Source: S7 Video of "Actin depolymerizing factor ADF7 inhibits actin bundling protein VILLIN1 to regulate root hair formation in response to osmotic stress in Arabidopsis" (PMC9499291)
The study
The authors use Arabidopsis mutants and overexpression lines of two actin-binding proteins, ADF7 (an actin-depolymerizing factor) and VLN1 (villin 1, known from earlier work to bundle actin filaments), and study actin organisation, reactive oxygen species and root hair formation, with and without osmotic stress.

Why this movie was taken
It belongs to a set following single actin filaments in root epidermal cells of different genotypes. This one shows vln1-2, a T-DNA insertion mutant of VLN1. Actin filaments are labelled with fABD2::GFP (green). Cells are in the elongation zone of the root apex, in seedlings grown for about 4 d, imaged by confocal microscopy with a 100x oil objective. Images were collected every 3 s, but the file has only 8 frames; the printed clock runs from 39 s to 96 s. The blue and yellow dots were added by the authors and are not explained; they probably mark two tracked filaments. A white scale bar is drawn; it is probably 10 µm, as in the matching figure. No drug treatment is mentioned for this movie.

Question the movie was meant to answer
How do neighbouring single actin filaments behave relative to each other over time in this mutant, and do they join into a bundle?

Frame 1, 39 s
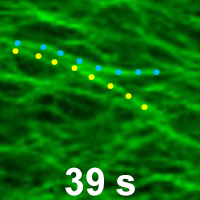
The cortical actin of a root epidermal cell in the elongation zone forms a crowded meshwork of fine filaments and thicker strands beneath the plasma membrane. In such cells, actin is known to guide myosin-driven organelle and vesicle traffic, and filaments constantly grow, get severed, slide and buckle. When two of them come side by side, crosslinkers can zip them into a bundle, which is usually more stable. Villin 1, described from earlier work as a simple calcium-insensitive bundler [PMC3426786], is disrupted here, so the test is whether neighbouring filaments still join without it. Other villins or fimbrins could probably still do so.

fABD2::GFP binds along F-actin, so its brightness roughly reports how much filament lies in a given place. The mutant still has a dense array, mostly running in a shared oblique direction, with several brighter strands that may be bundles or just overlapping filaments. The two marked filaments run nearly parallel, come closest where the signal is brightest (roughly 1 µm apart if the bar is 10 µm), then diverge: one bends to a flatter course while the other continues obliquely. They can be followed as two lines for nearly the whole way, although the dip between them almost disappears just before they diverge. A brief touch or crosslink there cannot be excluded, and one frame cannot show whether the gap will close, hold or open.

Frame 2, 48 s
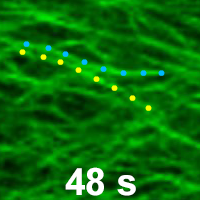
The two marked filaments have not zippered together over these 9 s. They still run side by side, come closest over the same bright stretch and diverge in nearly the same place. A dip in signal is still seen between them on both sides of the closest point, so they have not merged into one line. The dots sit further along the filaments, but the point of divergence has hardly moved, so this is not evidence of sliding. The oblique arm beyond it is about 15% fainter, perhaps because filament was lost there by severing or depolymerization, or because that stretch moved slightly out of focus.

The surrounding fine meshwork has changed more: below the pair, faint oblique filaments are newly visible and others have blurred, while several thicker strands persist. Growth, severing and sliding could all contribute. Bundles are thought to form by a "catch and zipper" mechanism [PMC3426786], in which a touch spreads along both filaments. Nothing spreads here, which fits weak crosslinking without VLN1, but equally fits two filaments that are simply lying near each other, and 9 s is too short to decide.

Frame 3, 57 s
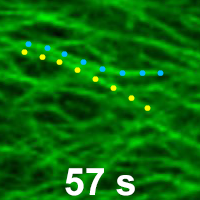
The two marked filaments still have not joined. After 18 s in total they remain two lines, closest over the same bright stretch and diverging at the same place, with the upper one holding its flat course and the lower one its oblique course. Just before the closest stretch the lower filament has drawn slightly nearer to the upper one and the space between them has partly filled with signal, but the closest stretch itself has not lengthened into a single line. Neither filament has visibly broken, and the faint oblique arm has not faded further, which argues against rapid ongoing disassembly there.

Zippering needs filaments mobile enough to swing together and crosslinkers that then hold them. Without VLN1 the second step may be weak, but here the filaments' separate arms barely move, so they may also be held apart by tethers to the membrane or to other filaments. In hypocotyl epidermal cells, single cortical filaments last only about 15-20 s on average [PMC13280191], so strands that persist this long could be small bundles already.

Below the pair, the fine meshwork shifts modestly, with some blurred areas now resolving into separate strands. Small filament movements, turnover or a slight focus change could explain this.

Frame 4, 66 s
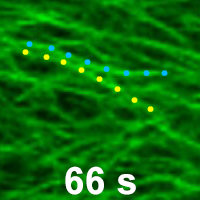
The two marked filaments remain unbundled after 27 s, and the dip between them is now clearer where they begin to diverge, so the closest stretch is two separate lines rather than one fused strand. The upper filament's flat arm is continuous and about as bright as at 39 s, so it shows no sign of severing or steady loss of actin. Proximity alone has therefore not been enough to zip this pair. That is expected if crosslinking is weak without VLN1, but filaments that never quite touch, or that are tethered apart, would look the same.

The meshwork below is again the more changeable part. One curved strand has faded along its flatter part while its oblique part persists, and a nearby brighter junction between crossing strands has dimmed. A short oblique strand beside them stands out more clearly. Such uneven change fits local turnover, probably with ADF-type severing and depolymerization contributing, but strands could also have moved out of the thin optical section.

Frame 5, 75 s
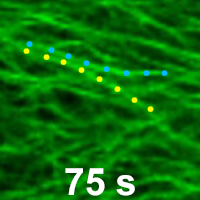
The two marked filaments still run as a separate pair after 36 s, diverging at the same place into the same flat and oblique arms. Where they run side by side before the closest stretch, the upper filament's traced path lies slightly nearer the lower one. This could be a small sideways flex, but the filament signal itself shows little change in spacing there and the dip between the two remains, so it is not zippering. The lower filament has dimmed slightly where the pair diverges, while its arm further along is a little brighter than 9 s ago, so there is no clear sign of severing.

The meshwork below has rearranged more. Two actin-poor gaps have partly filled with diffuse signal and faint strands, and a brighter patch has appeared among the crossing strands while one beside it has dimmed. Filaments probably slid or grew into these gaps as others were lost, although out-of-focus actin could also fill them. Without VLN1, this pair stays unjoined while its surroundings change, but other bundlers may still stabilise the thicker strands.

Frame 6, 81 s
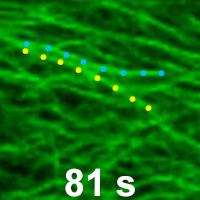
The two marked filaments remain unjoined along their closest stretch after 42 s, and they diverge at the same place. The slight approach of the upper filament noted at 75 s has not lasted just before that stretch: its traced path is again a little further from the lower one, so that shift was probably tracing error or a brief flex. A change has begun at the opposite end of the pair, away from the divergence. Signal between the filaments there has brightened by about a fifth and the dip between them is faint. Actin has probably been added between them or a third strand has come alongside, though a focus change could contribute. The lower filament's oblique arm is nearly as bright as at 39 s, so its earlier dimming was not lasting loss.

In the fine meshwork below, a shallow curved strand now stands out where the signal was more diffuse, while the bright patch that appeared at 75 s has dimmed and spread. That patch was therefore not a stable new bundle. Filaments probably overlapped there briefly and then slid apart or lost actin, although 6 s of small focus drift could look similar.

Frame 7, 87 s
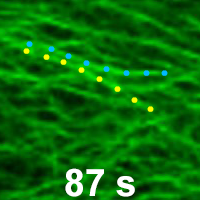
The two marked filaments are still not zippered after 48 s: a dip in signal separates them through the closest stretch, and they diverge at the same place into the same flat and oblique arms. Just before the closest stretch their traced paths are again slightly nearer, by about a tenth, so the pair may flex by small amounts without the gap closing. At the end away from the divergence, the signal added between them persists. Lasting separation at such close range fits weak crosslinking without VLN1, but tethered arms, or filaments that are near neighbours without touching, would also give it.

The lower filament has dimmed just past the divergence and again beyond its last traced point, while a strand crossing it there at a steep angle now stands out, with a bright spot close to the crossing. Actin may have been lost from one strand as the other gained filament or moved into the focal plane. No cut end is visible, so severing remains a guess. Above the pair, an actin-poor gap is clear again after being less distinct, probably because fine filaments slid aside or depolymerized, or through a small focus change. The surrounding network thus keeps rearranging within seconds without pulling this pair together.

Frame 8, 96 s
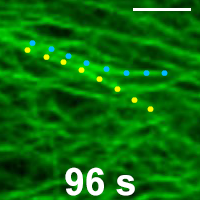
The two marked filaments end the movie unjoined: after 57 s they still show as two lines through their closest stretch and diverge at the same place. They have not stayed perfectly still. On the side away from the divergence their spacing is roughly a fifth smaller than at 39 s and the space between them is brighter, most of all at the far end, where a bright strand now runs into the pair. This could be the start of joining there or just a third strand overlapping them, and it has not spread along the pair. Weak crosslinking without VLN1 would predict this, but tethered or merely neighbouring filaments would look the same. One pair in one cell cannot show that VLN1 loss is the cause.

The lower filament's oblique arm has dimmed again beyond the divergence, to about its 48-66 s level, so its brightness fluctuates. A flatter strand meeting it there has brightened fairly steadily since 39 s and now appears continuous with it. Filament growth or joining could build such a strand, as could a slow focus shift; no cut end is visible.

In the meshwork below, an actin-poor gap has shrunk and changed shape, with an oblique strand now clearer along its edge and a brighter band beneath it. Filaments probably slid or grew there, though focus drift could contribute. The gap above the pair persists.

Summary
Root epidermal cells keep a cortical actin network in which filaments grow, break, slide and meet. From other work, crosslinkers such as villins can hold meeting filaments together as bundles. In this vln1-2 cell, fABD2::GFP shows that a dense, mostly oblique array persists without VLN1, including thicker strands that other bundlers may support.

Two marked filaments run closely side by side, come nearest over a short bright stretch (roughly 1 µm apart if the bar is 10 µm) and diverge into a flat arm and an oblique arm. From 39 to 96 s they can be followed as two lines through that stretch, though the dip between them is shallow in places. On the side away from the divergence their spacing falls by roughly a fifth, with small reversals, and from 81 s the space between them brightens at the far end. The oblique arm fades by 48 s, recovers by 81 s and is faint again at 96 s, with no visible cut end.

The finer meshwork changes more: actin-poor gaps partly fill or reopen, and strands appear or fade between frames. Turnover and sliding are likely, though slight focus drift could contribute.

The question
Over the 57 s recorded, the two neighbouring filaments stay close and draw slightly nearer in part, but do not join into a bundle along their closest stretch. The point where they diverge stays put, so nothing zippers toward the arms.

For comparison, in the same study's wild-type movie the two marked filaments close a much wider gap and become one traced strand within about 18 s, and those in the adf7-2 movie join within about 15 s. In the adf7 vln1 double mutant they stay separate over 39 s. The vln1-2 result therefore fits a need for VLN1 in joining, but each movie shows one selected pair. Here the filaments are resolved as separate along most of their length, so tethering, or simply never touching, would look the same. Short crosslinks where the dip is faint, and joining at the far end after 81 s, cannot be excluded.

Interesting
First, a flatter strand below the upper arm, patchy at 39 s, brightens fairly steadily and by 96 s appears continuous with the lower filament near the divergence. The oblique arm fluctuates meanwhile, so this is not a simple exchange of actin between them. Filament growth, annealing or a third filament joining could explain it; so could a slow focus change. Confidence is high in the brightening, low in its cause. Faster imaging through several focal planes, with and without Arp2/3 inhibition, would help.

Second, the divergence point stays put while nearby filaments rearrange, so membrane or network attachments may anchor it. Confidence in its stability is high, but in anchoring low. Co-imaging membrane-linked actin proteins, or cutting one arm by laser to see whether it springs away, would test this.

Third, the actin-poor gap above the pair is clear at 39 and 57 s, less distinct at 75 and 81 s, and clear again at 96 s. It was therefore not newly formed late in the movie. An organelle pressing against the cortex could keep this space open. Confidence is low; an organelle marker would test it.

